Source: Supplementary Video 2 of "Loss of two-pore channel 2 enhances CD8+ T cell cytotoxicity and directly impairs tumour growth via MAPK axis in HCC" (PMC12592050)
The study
The authors remove or inhibit the endolysosomal ion channel TPC2 in liver cancer cells, with knockout of another lysosomal channel, TRPML1 (ML1), for comparison, and examine lysosomes, growth and immune recognition.

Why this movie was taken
It is one of a set following single pH-sensor microparticles in wild-type and knockout cells. Here the cells are human Hep3B with TPC2 knocked out. The silica particles carry a pH-sensitive dye (FITC) and a reference dye (RBITC). One particle is tracked by computer; its marker and trajectory are colour-coded by local pH (cyan = neutral, magenta = acidic). The grey image looks like transmitted light (not stated). Single panel, 137 frames. Time-lapse experiments ran over 15 h at 37 °C; the frame interval and this clip's duration are not given. Scale bar 5 µm.

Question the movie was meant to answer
How does a single sensor particle move in these cells, and does the pH around it change over time?

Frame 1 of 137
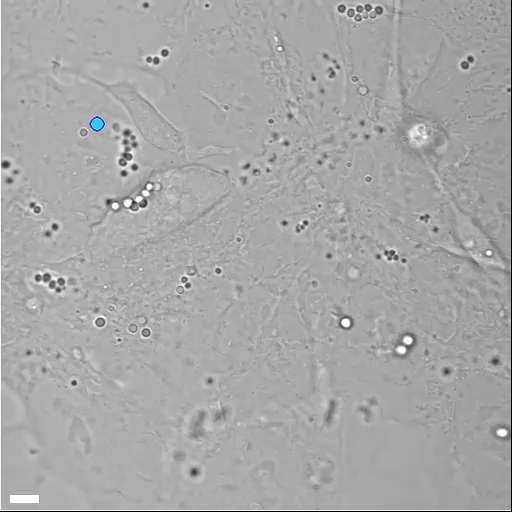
Hep3B cells lacking TPC2 have been given silica microspheres that report the acidity of whatever surrounds them. The dye FITC dims as it takes up protons while RBITC stays steady, so their ratio gives local pH. Normally, a cell wraps membrane around such a particle and draws it into a vesicle, which motors carry along microtubules. The vesicle fuses with late endosomes and lysosomes and is acidified by the proton-pumping V-ATPase. TPC2 releases sodium or calcium from these compartments, depending on what activates it; its activation can alter vesicle pH and motility, but reports on its role in lysosomal pH conflict (PMC7108868). The test is whether a particle still moves and acidifies without it.

At the start, the tracked particle sits in near-neutral surroundings according to its pH-coded marker, and has no trajectory yet. It lies beside an elongated cell body, over what may be a thin cell sheet. It could be outside, bound to the surface, or in a vesicle that has not acidified; one image cannot separate these. The cells are flat and widely spread, with long, tapering processes. Many other spheres sit singly or in clusters, some lined up along a cell edge. The larger ones, about 2 µm across, are probably sensors being bound or taken up. The clustered ones of about 1 µm could be sensors too, but may be the cell's own lipid droplets, since nothing here identifies them. Their differing brightness mainly reflects focal height, not pH.

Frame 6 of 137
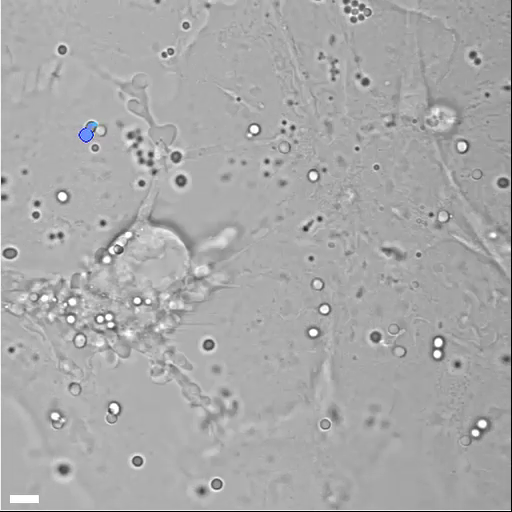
The compartment around the tracked particle appears to be acidifying: its pH marker shifts steadily from near neutral toward the acidic side, without approaching the acid extreme. This fits early uptake, with V-ATPase pumping protons into a young endosome, although FITC bleaching would look similar. The particle moves only a few micrometres relative to a neighbouring sphere, so it shows local repositioning rather than a long motor-driven run.

The larger event is cell collapse. The flat cell below draws in over several frames into a granular, blebbing mass that gathers its particles, while the spindle cell beside the particle breaks into bulges joined by thin strands. The cell with spheres along its edge also rounds up and carries them with it, so they are attached or internalised. Actomyosin contraction detaching membrane from cortex would explain the blebs; apoptosis or light or handling stress is possible, and TPC2 loss cannot be blamed without wild-type cells. The tracked particle stays outside this collapse, so these cells probably do not hold it.

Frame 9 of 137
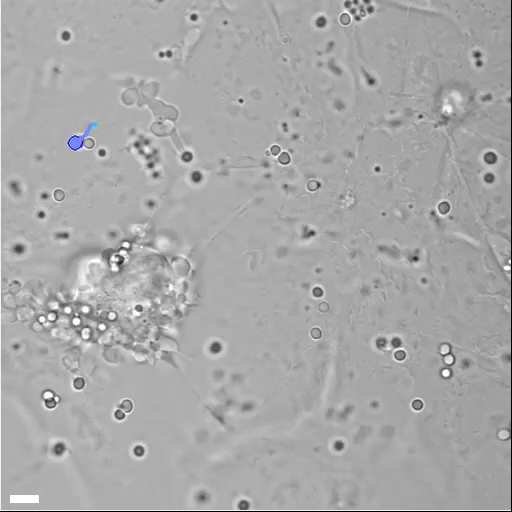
The rounded cell now joins the collapse and begins to bleb. Its process toward the spindle fragment beads, thins and has gone by the current frame, leaving that fragment as an apparently separate string of bulges. A large bulge swells beside its row of spheres, and smaller blebs then replace its smooth far margin. Loss of adhesion with cortical contraction would drive this: pressure pushes membrane out where the cortex is weak. The lower mass also withdraws a process, leaving a thin retraction fibre. Combined beading, blebbing and fragmentation makes apoptosis more likely, but no death marker confirms it. The spheres stay with the cell bodies.

The tracked particle creeps about 2 µm farther and its marker shifts slightly more acidic, so any acidification is gradual. Its neighbouring sphere now moves with it while another nearby goes a different way, arguing against pure stage drift. The pair may share a compartment or a patch of membrane; dragging by an unseen cell sheet is as plausible as motor transport.

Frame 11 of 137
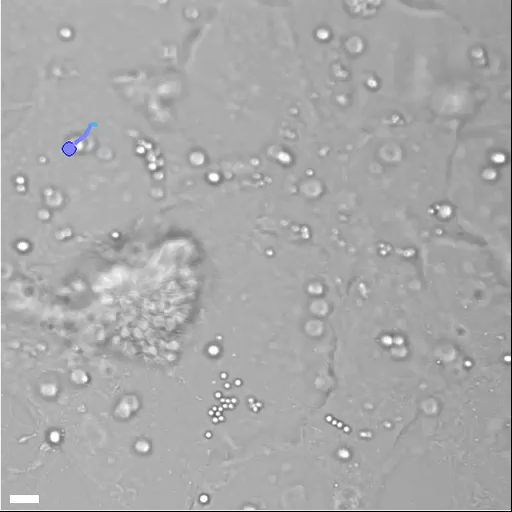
Between frames 9 and 10 the collapsing cells keep blebbing. Bulges on the large mass change shape, fine strands extend from its edge, and the spindle fragment redistributes its swellings and tapers toward a sphere. Turnover like this fits a cortex that is still contractile and repairing itself, with pressure driving out new bulges, so these cells had probably not yet lysed.

By frame 11 the focal plane has shifted, so the spheres' switch from dark to bright and the apparent new clusters do not show fresh uptake; many were already present as blurred shadows. The mass now shows a dense field of small, leaf-like projections, probably another level of its blebbed surface, and whether it changed structurally cannot be judged.

The tracked particle's pH marker stays mildly acidic with no clear further drop. Its roughly 1.5 µm shift comes mostly with the refocusing, and a bright sphere lies beside the marker, so this step is weak evidence for transport.

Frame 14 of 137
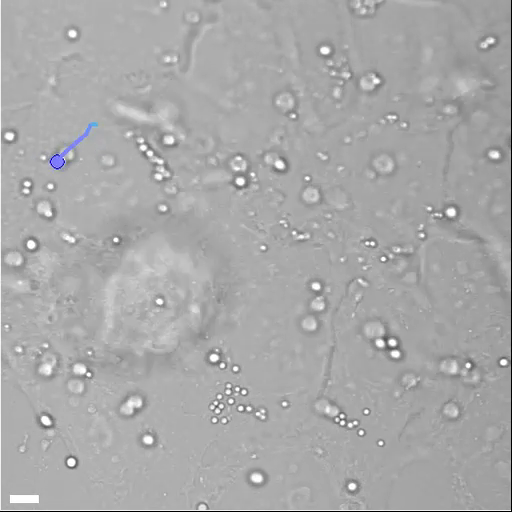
The collapsed mass probably rises out of focus as a rounded body, rather than visibly falling apart. Its dense projections blur first, then a smoother outline about 18 µm across emerges and fades to a pale disc, while the granular cytoplasm of a flat cell and small spheres come into focus at the lower level. Rounding with loss of adhesion would leave such a body perched above living neighbours. Failing cortical contraction and membrane rupture could also smooth it, but no dye reports membrane integrity, so the loss of blebs cannot be read as a later stage of death. The sphere that stays sharp within its outline could lie in or below it.

Elsewhere, the large cluster of small spheres loosens and a neat chain breaks into a scatter, so their attachments or compartments are being rearranged, perhaps as the thin cells holding them spread.

The tracked particle travels about 3 µm farther along the same line, slowing with each step, while several nearby spheres shift the opposite way and the field as a whole barely moves. This strengthens the case for local transport or traction over drift. Its companion still follows, and its pH marker holds mildly acidic, without clear further acidification.

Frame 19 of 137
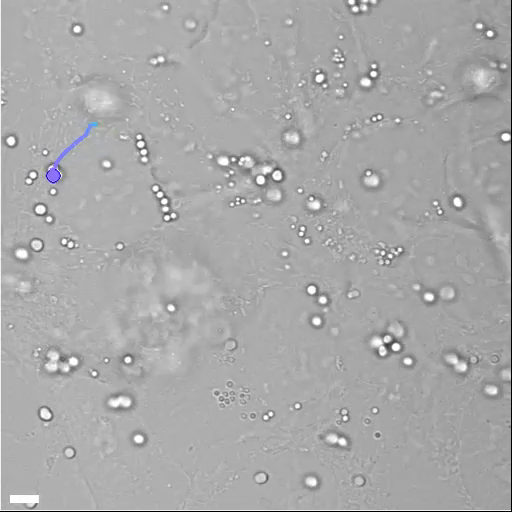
The tracked particle now looks as if it is inside a living cell, in a compartment that is still acidifying. Its marker takes another modest step toward acidic, although FITC bleaching remains possible. After bending from its straight path it nearly pauses, then moves on, ending about 2.5 µm from where it was along the margin of a smooth oval, roughly 20 µm across, with faint internal spots. This is probably a nucleus in a flat cell, since granular material and other spheres also border it. Endosomes carried by dynein commonly gather there, so this weakens my suggestion that an unseen cell sheet dragged the particle.

Across the oval, a slightly zigzag file of small spheres straightens into one chain, then splits into two groups joined by a thin line. These spheres are therefore confined along a shared boundary.

The collapsed cell loses its outline and becomes diffuse patches, but it lies above the level of the sharply focused cytoplasm beneath it, so its state cannot be judged. The spindle remnant, if followed correctly, shifts many micrometres away and back, as a loosely tethered body would.

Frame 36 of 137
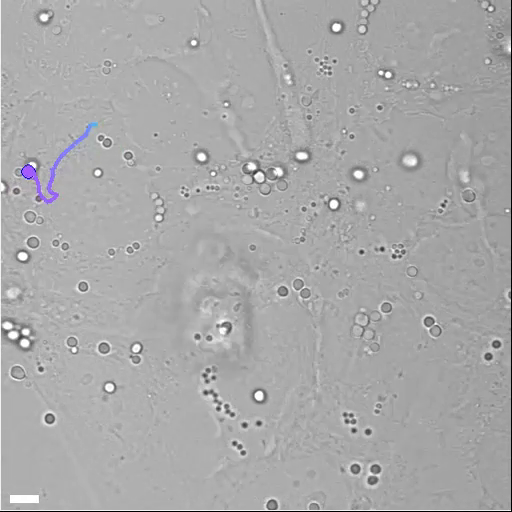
The tracked particle's compartment reverses direction while becoming more acidic, so movement and apparent acidification both continue in a cell reported to lack TPC2. It follows the oval's margin for nearly 5 µm, makes a tight hairpin turn, then runs back about 6 µm on a separate path farther from the oval, slowing toward the end. Nearby spheres barely shift during the return, which argues against stage drift. Alternating dynein and kinesin pulling is a likely cause, though cytoplasmic flow is possible. The marker's further shift fits continued proton pumping or fusion with acidic vesicles, with bleaching still unexcluded.

Other spheres spread along the oval's edge, several sliding from the old chain onto its lower margin. This supports a nucleus that excludes their compartments.

The collapsed cell's remnant shifts up to about 10 µm aside and appears to roll over: rounded lobes and a clump of bright spheres come and go on it, and it ends looking narrower. Streaky cytoplasm is visible where it lay. A loosely held corpse tumbling above a living spread cell fits; its smaller outline probably reflects turning and focus. Below it, a packed cluster of small spheres strings out, probably along a cell or nuclear boundary.

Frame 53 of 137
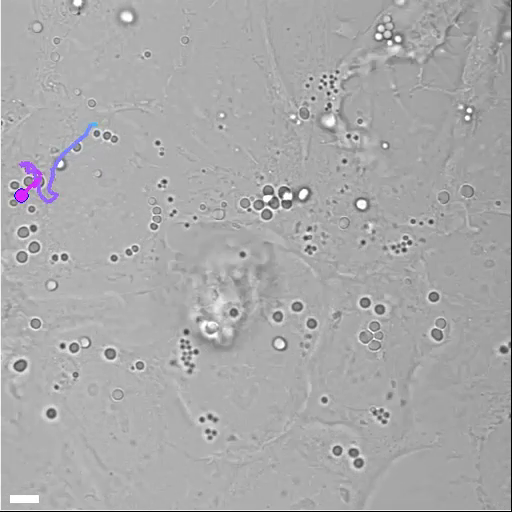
The tracked particle's compartment pauses, then moves in bursts, and its apparent pH falls sharply toward the end. It jitters within 2-3 µm, works nearly 5 µm back toward the presumed nucleus, then hops about 4 µm away in a single frame, more than twice any earlier step. The fall is not confined to that hop: the marker begins to shift about four frames earlier, wavering as two or more spheres crowd against the particle, and is strongly acidic by the end. Fusion with an acidic lysosome could produce a fall over several frames, and bleaching should act more gradually. However, spheres remain within 1-2 µm of where the particle last was, so a hop of the tracker onto a neighbour is at least as likely as a real jump; from here both identity and pH are provisional.

The collapsed cell's remnant swings more than 10 µm away and back with its bright spheres, while spheres in the flat cell beside it stay grouped, supporting a loosely tethered corpse. It looks broad and granular again, as expected of a body that tumbles.

Below it, the strung-out small spheres regroup into two clumps, perhaps drawn together by motors. Late on, a distant cell shows a thick, ruffled edge with branching fibres, probably retracting and carrying spheres along.

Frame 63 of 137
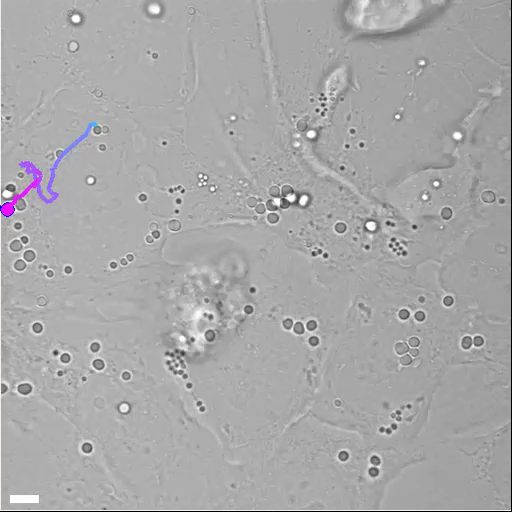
The tracked particle's compartment keeps travelling away from the presumed nucleus, covering about 3.5 µm along the line of its last run, mostly in the first few frames before nearly stalling. Its pH marker moves a little closer to the acid extreme during that run, then levels off. A lasting low reading fits V-ATPase holding a late endosome or lysosome acidic, despite the reported TPC2 loss, but it doesn't rule out the earlier tracker swap or loss of FITC signal.

The distant ruffled cell finishes retracting. Its branching edge narrows to a tapering tail while the body gathers into a smooth, thick oval; the tail then thins and separates, leaving a small remnant beside clustered spheres. Cortical contraction with adhesion loss would do this. Without clear blebbing, mitotic rounding or detachment is as plausible as death. Its neighbour across the gap also draws up briefly into a thick ridge with a raised knob, which lowers again as its margin spreads thin, so the loss of contact disturbs both cells.

Next to the corpse, which remains granular and loosely mobile, small spheres string out between the two clumps along a cell or nuclear margin, so the clumps were only temporary.

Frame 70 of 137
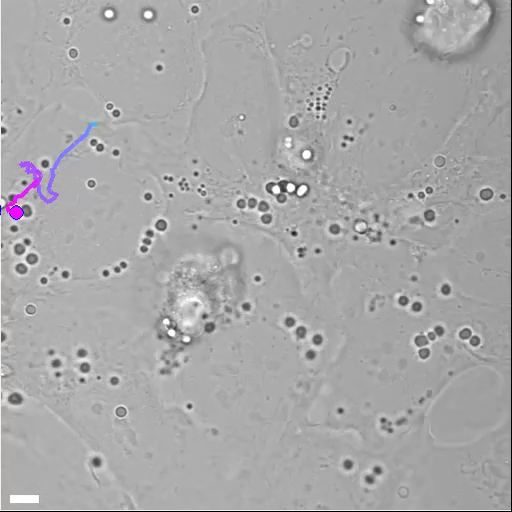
The retracted cell has let go of the substrate. It now swings roughly 10 µm between successive frames, first passing over its own remnant, then leaving and returning, and its smooth oval becomes a smaller, uneven ball with spheres on it. A mitotic cell usually stays anchored by retraction fibres, so my suggestion of mitotic rounding looks weaker; detachment, perhaps with early death, fits better, though a thin tether could remain.

Where it had been attached, the thick ridges soften into thin, granular cytoplasm, probably as tension is lost or neighbouring cells spread in, although a focus change also flattens their contrast. The left-behind remnant opens out, and its small spheres separate into a loose lattice. The packed group beside the larger sphere scatters at about the same time, so these spheres were not all fixed in one rigid compartment.

The tracked particle stalls, then backs up about 1.5 µm beside another sphere. Its marker stays strongly acidic, consistent with a maintained acidic compartment, but particle identity remains uncertain.

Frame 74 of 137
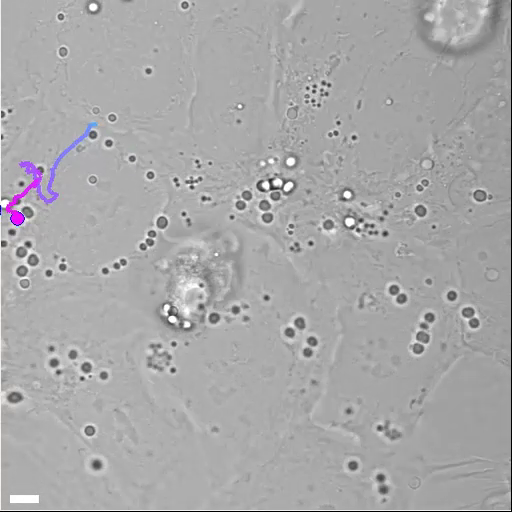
The flat cell bordering the tracked particle keeps sorting sphere-containing compartments around its presumed nucleus. Spheres bunched at the upper margin spread apart and slide along it, one from the side moves up to join them, and the lower chain holds its place. Motors pulling against a stiff nucleus would do this, although cytoplasmic flow could contribute. The tracked compartment creeps only about 1 µm while its marker stays strongly acidic, so it moves little with no sign of pH recovery; particle identity is still uncertain.

In neighbouring cells, four spheres re-pair and a compact cluster lines up into a chain, so these spheres can move relative to one another.

At the far side, a smooth oval widens, then opens into a straighter edge with fibres nearby. This is probably a gap between retracting cells, though a nucleus passing out of focus is possible. The detached cell now stays within a few micrometres, perhaps held by a tether.

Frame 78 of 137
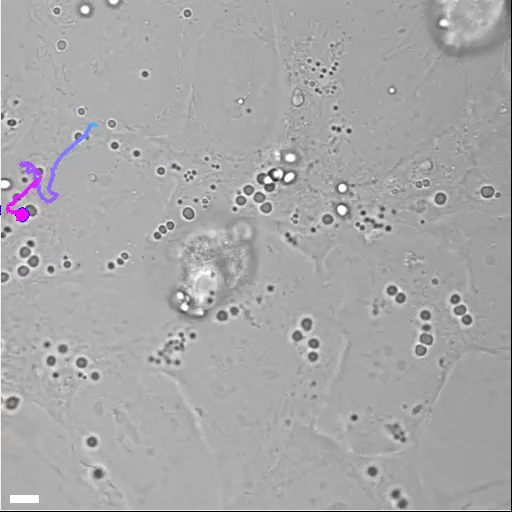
The flat cell beside the tracked particle shifts the cargo on the far side of its presumed nucleus outward. One large sphere moves steadily about 4.5 µm and the trio behind it about 3 µm, while the lower chain moves only about 1 µm. A nucleus that slides or changes shape would push these compartments along its margin; cytoplasmic flow or motor transport could contribute. The collapsed corpse moves 2-3 µm the same way, perhaps carried by the cells below. Spheres elsewhere move in other directions, so stage drift cannot explain everything.

The tracked compartment creeps only about 1 µm beside its neighbour. Its marker stays strongly acidic, still with no sign of pH recovery, though particle identity remains uncertain.

Neighbouring cells also rearrange their cargo: one packed group opens into two bands, another stretches beside a lengthening cell edge, and a lone sphere joins a pair. Curved margins sharpen between cells, probably as their edges spread or retract under tension, although focus affects their contrast.

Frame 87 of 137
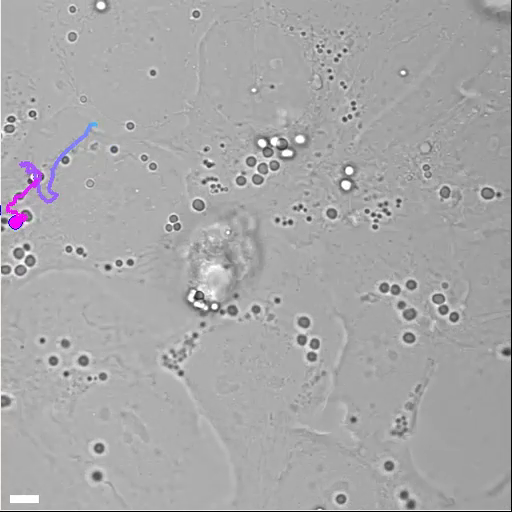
The detached cell finally drifts out of view, weakening my idea that a tether held it, while the remaining flat cells keep remodelling their margins and cargo. Between the corpse and the cells beyond, a pointed cell edge loses its sharp tip over the first few frames. Its small trio of spheres moves 2-3 µm inward to join a row, as expected if the edge retracts with its cytoplasm, although a neighbour spreading over it is possible.

Elsewhere, one packed cluster stretches toward the corpse beside a curved edge, and another lines a narrow, tapering process. Tension drawing out these edges could carry cargo with them, as could motors. A chain of larger spheres also breaks up, so they were not locked together.

The tracked compartment advances briefly, then ends about 1.5 µm from its starting point. Its companion shifts with it while spheres across the presumed nucleus move the opposite way, supporting local transport or cytoplasmic deformation over stage drift. Its marker stays strongly acidic, without visible recovery; particle identity remains uncertain.

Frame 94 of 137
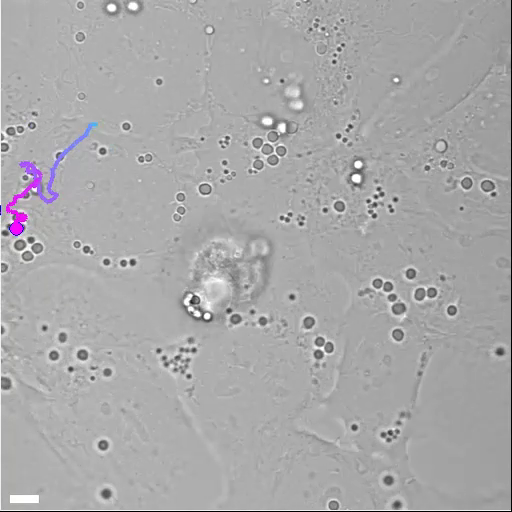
The flat cells keep remodelling beneath the dead remnant, and their thin extensions give up cargo. The narrow, tapering process becomes a fine beaded strand while its small spheres slide 2-3 µm into a cluster at its base, as expected if cytoplasm drains from a retracting process; motors could help. The cluster stretched toward the corpse pulls back and broadens into a loose lattice as the bordering edge fades, so that stretching was temporary. This suggests relaxing tension or spreading, though focus affects the edge's contrast.

In the large mixed cluster, two bright spheres separate and move several micrometres away, blurring, while the focused ones close into a tight pack. The bright ones probably sit higher, perhaps on the upper surface and never internalised. The corpse shifts about 2 µm; a rounded bulge stands out more clearly.

The tracked compartment creeps about 1.5 µm toward a neighbouring group that approaches from the opposite side, which again argues against stage drift. Its marker stays strongly acidic, with particle identity still uncertain.

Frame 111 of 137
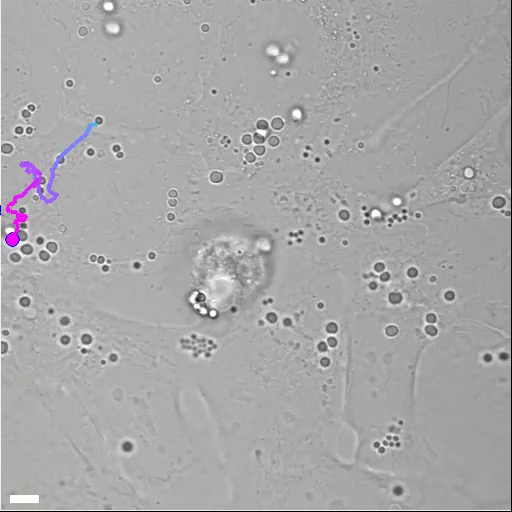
The flat cells repeatedly disperse and regather their cargo, so small-sphere clusters appear transient rather than fixed in one rigid compartment. Next to the corpse, one group strings out diagonally and closes into a tight rosette over the next few frames. Below it, a triangular scatter shifts about 4 µm and packs into a compact oval. Motors converging on one site, or shared traction from the cytoplasm, could do this.

Farther off, another lattice flattens into a row near the point of a cell whose granular cytoplasm and edge become clearer. This cell is probably spreading or being pulled taut, although focus may add contrast. Two bright spheres move separately nearby, consistent with a higher position.

The tracked compartment advances about 2 µm, mostly early, then nearly stalls as several neighbours move the other way. This suggests intermittent local transport or cytoplasmic deformation. Its marker stays strongly acidic without visible recovery; particle identity remains uncertain. The corpse shifts only slightly.

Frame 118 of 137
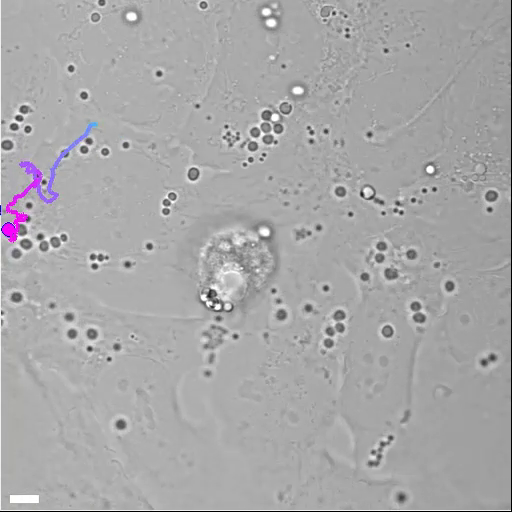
The flat cells keep pulling their edges and cargo into line. Near the far tapering cell, the compact group of small spheres thins into an oblique row, while a neighbouring cell margin extends into a narrow tip pointing toward it. Tension from these edges or transport along a microtubule bundle could align them. Above the corpse, a large sphere slides about 4 µm toward the presumed nucleus as fine, branching cell margins become visible at it, so a moving edge probably carries it.

The oval cluster below the corpse loses its packing early and shifts about 3 µm, leaving a short trail of spheres. This again fits transient gathering, though its blurring partly reflects focus. The corpse moves about 2 µm and keeps its rounded outline, with a clear vacuole-like body inside.

The tracked compartment gradually backs up about 1.5-2 µm. Many spheres across the field shift in roughly the same direction, so stage drift may contribute, making this weak evidence for motor reversal. Its marker stays strongly acidic; particle identity remains uncertain.

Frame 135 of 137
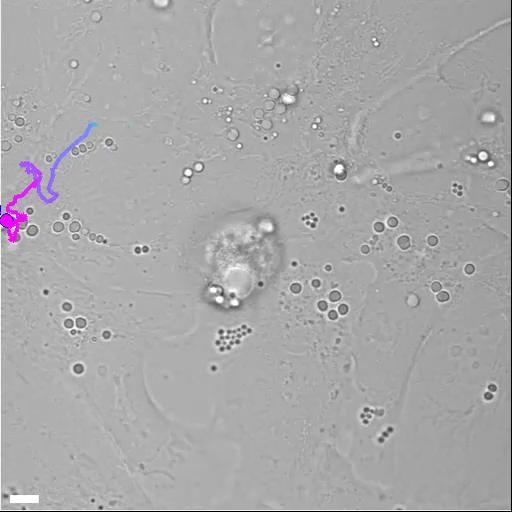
The flat cells keep reshaping their margins and moving cargo locally, while the tracked compartment stays almost confined. It creeps about 1.5 µm back toward its recent path, and its marker remains strongly acidic. Nearby spheres share this direction, so cytoplasmic movement may contribute. If it is the original particle, acidification persists despite the reported TPC2 loss; wild-type cells are needed to judge whether pH or motility is altered.

Above the corpse, the large sphere moves nearly 10 µm away from the presumed nucleus, mostly late, with a trio following. Elsewhere a pair goes the opposite way, which argues against drift alone. A row near the far tapering cell clumps, strings out and splits in two, so gathering is again temporary.

A long margin in the lower cell sharpens, then fades, while ridges thicken across the field, probably as cells retract. Late refocusing exaggerates these ridges and explains why the cluster below the corpse resolves into a compact raft.

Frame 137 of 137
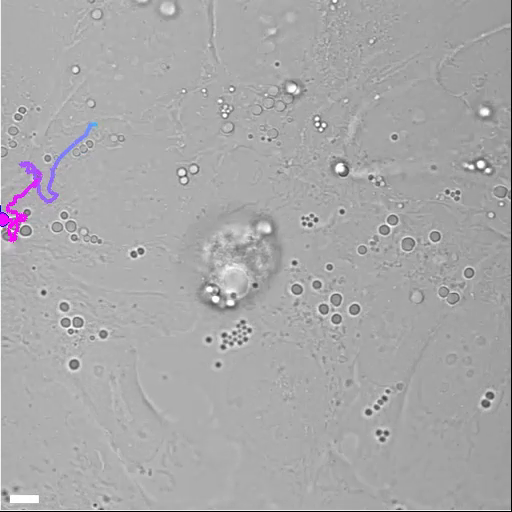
The tracked compartment ends the movie still strongly acidic and barely moving, creeping about 1 µm out toward the limit of view. Spheres right beside it slide the same way, while several beyond the corpse move up to about 2 µm in the opposite direction. The cytoplasm may therefore be carrying it locally, and simple stage drift is unlikely.

The lower cells swap cargo arrangements. One compact cluster opens into a row while the short row beside it closes into a tight group, so these spheres are still not rigidly joined. The raft below the corpse turns and sheds a sphere. The thick ridges fade again, so they were either brief tension folds or partly focus, and my reading of them as retracting cells is weaker.

Overall, apparent acidification occurs without TPC2 and movement shifts from directed runs to confined creeping. The study's wild-type Hep3B movie also shows a particle going from near neutral to strongly acidic. With one particle each, unknown frame intervals and a possible particle swap here, any effect of the channel on speed or final pH stays open.

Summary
In general, cells draw particles into vesicles, move them along microtubules with motors, and acidify them with V-ATPase as they mature into lysosomes. These Hep3B cells reportedly lack TPC2. The frame interval is unknown, so times are frame numbers.

The tracked particle starts near neutral. By frame 14 it reads mildly acidic, having moved about 9-10 µm along a fairly straight path. Between frames 14 and 36 it follows a presumed nucleus, makes a hairpin turn and returns about 6 µm, with its marker shifting slowly further toward acidic. Over frames 48-57 the marker falls to strongly acidic and then stays so; within this fall, at frame 53, the track hops about 4 µm in one frame. After frame 63 the particle mostly creeps back and forth within a few micrometres, partly with its neighbours, so the cytoplasm may be carrying it.

Around it, cells collapse and bleb early (frames 2-11), probably dying, and a loosely held, tumbling remnant persists to the end. Another cell retracts (frames 53-63), detaches and has all but left view by frame 87. The remaining flat cells keep reshaping their edges and rearranging spheres.

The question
The movie answers this partly. The particle moves intermittently: a fairly directed run, a reversal (frames 14-36), pauses and bursts (36-63), then confined creeping (63-137). It ends roughly 23 µm from its start. Local pH appears to change from near neutral (frame 1) through mildly acidic (6-19) and more acidic (36) to strongly acidic (about 57), without visible recovery by frame 137.

The study's wild-type Hep3B movie shows a similar course: a quick early shift, a plateau, a second fall and then a mostly lasting acidic reading. So acidification in this pattern does not need TPC2 to be absent or present, as far as one particle each can show. The second fall comes at a lower frame number in wild type (about 24-27), but without frame intervals or more particles this is not evidence of slowing. Similar sensors acidified in about 16-20 minutes on average in two breast cancer lines (PMC9052195).

A possible particle swap near frame 53 makes the last step and later track provisional, although comparable falls occur elsewhere without such a hop. FITC bleaching could mimic acidification; in the study's multi-particle movie some particles stay near neutral while others turn acidic, which makes bleaching alone less likely. The marker nears its acid limit late on and would hide further changes. Motor transport is inferred.

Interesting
1. Small spheres of about 1 µm repeatedly pack, string out and regather, often apart from the larger spheres (frames 70, 94, 137). They may be lipid droplets rather than sensors, since similar small bodies are left unmarked in the multi-particle movie, or small sensors in separate vesicles. The rearrangement is clear; identity and cause are not. Use a neutral-lipid dye with the sensor fluorescence and LAMP1, then depolymerise microtubules or inhibit dynein.

2. Large and small spheres line the margin of a smooth oval without obviously filling it (frames 19-74). A stiff nucleus may exclude and steer them. I am moderately confident of the alignment, less so that the oval is a nucleus. A DNA dye with three-dimensional imaging would test this, and lamin A/C depletion would test whether stiffness matters.

3. A probable corpse carrying bright spheres lies over flat cells and still has a vacuole-like body at frame 137, while another cell rounds up, detaches and is not seen to divide (frames 53-87). In the wild-type movie a retracting, rounding cell stays in place and splits into two. Persistence of the corpse is fairly clear, death only probable, and whether TPC2 loss matters cannot be told from single fields. Use annexin V, a membrane-impermeant dye and labelled neighbours, comparing many wild-type and knockout cells.

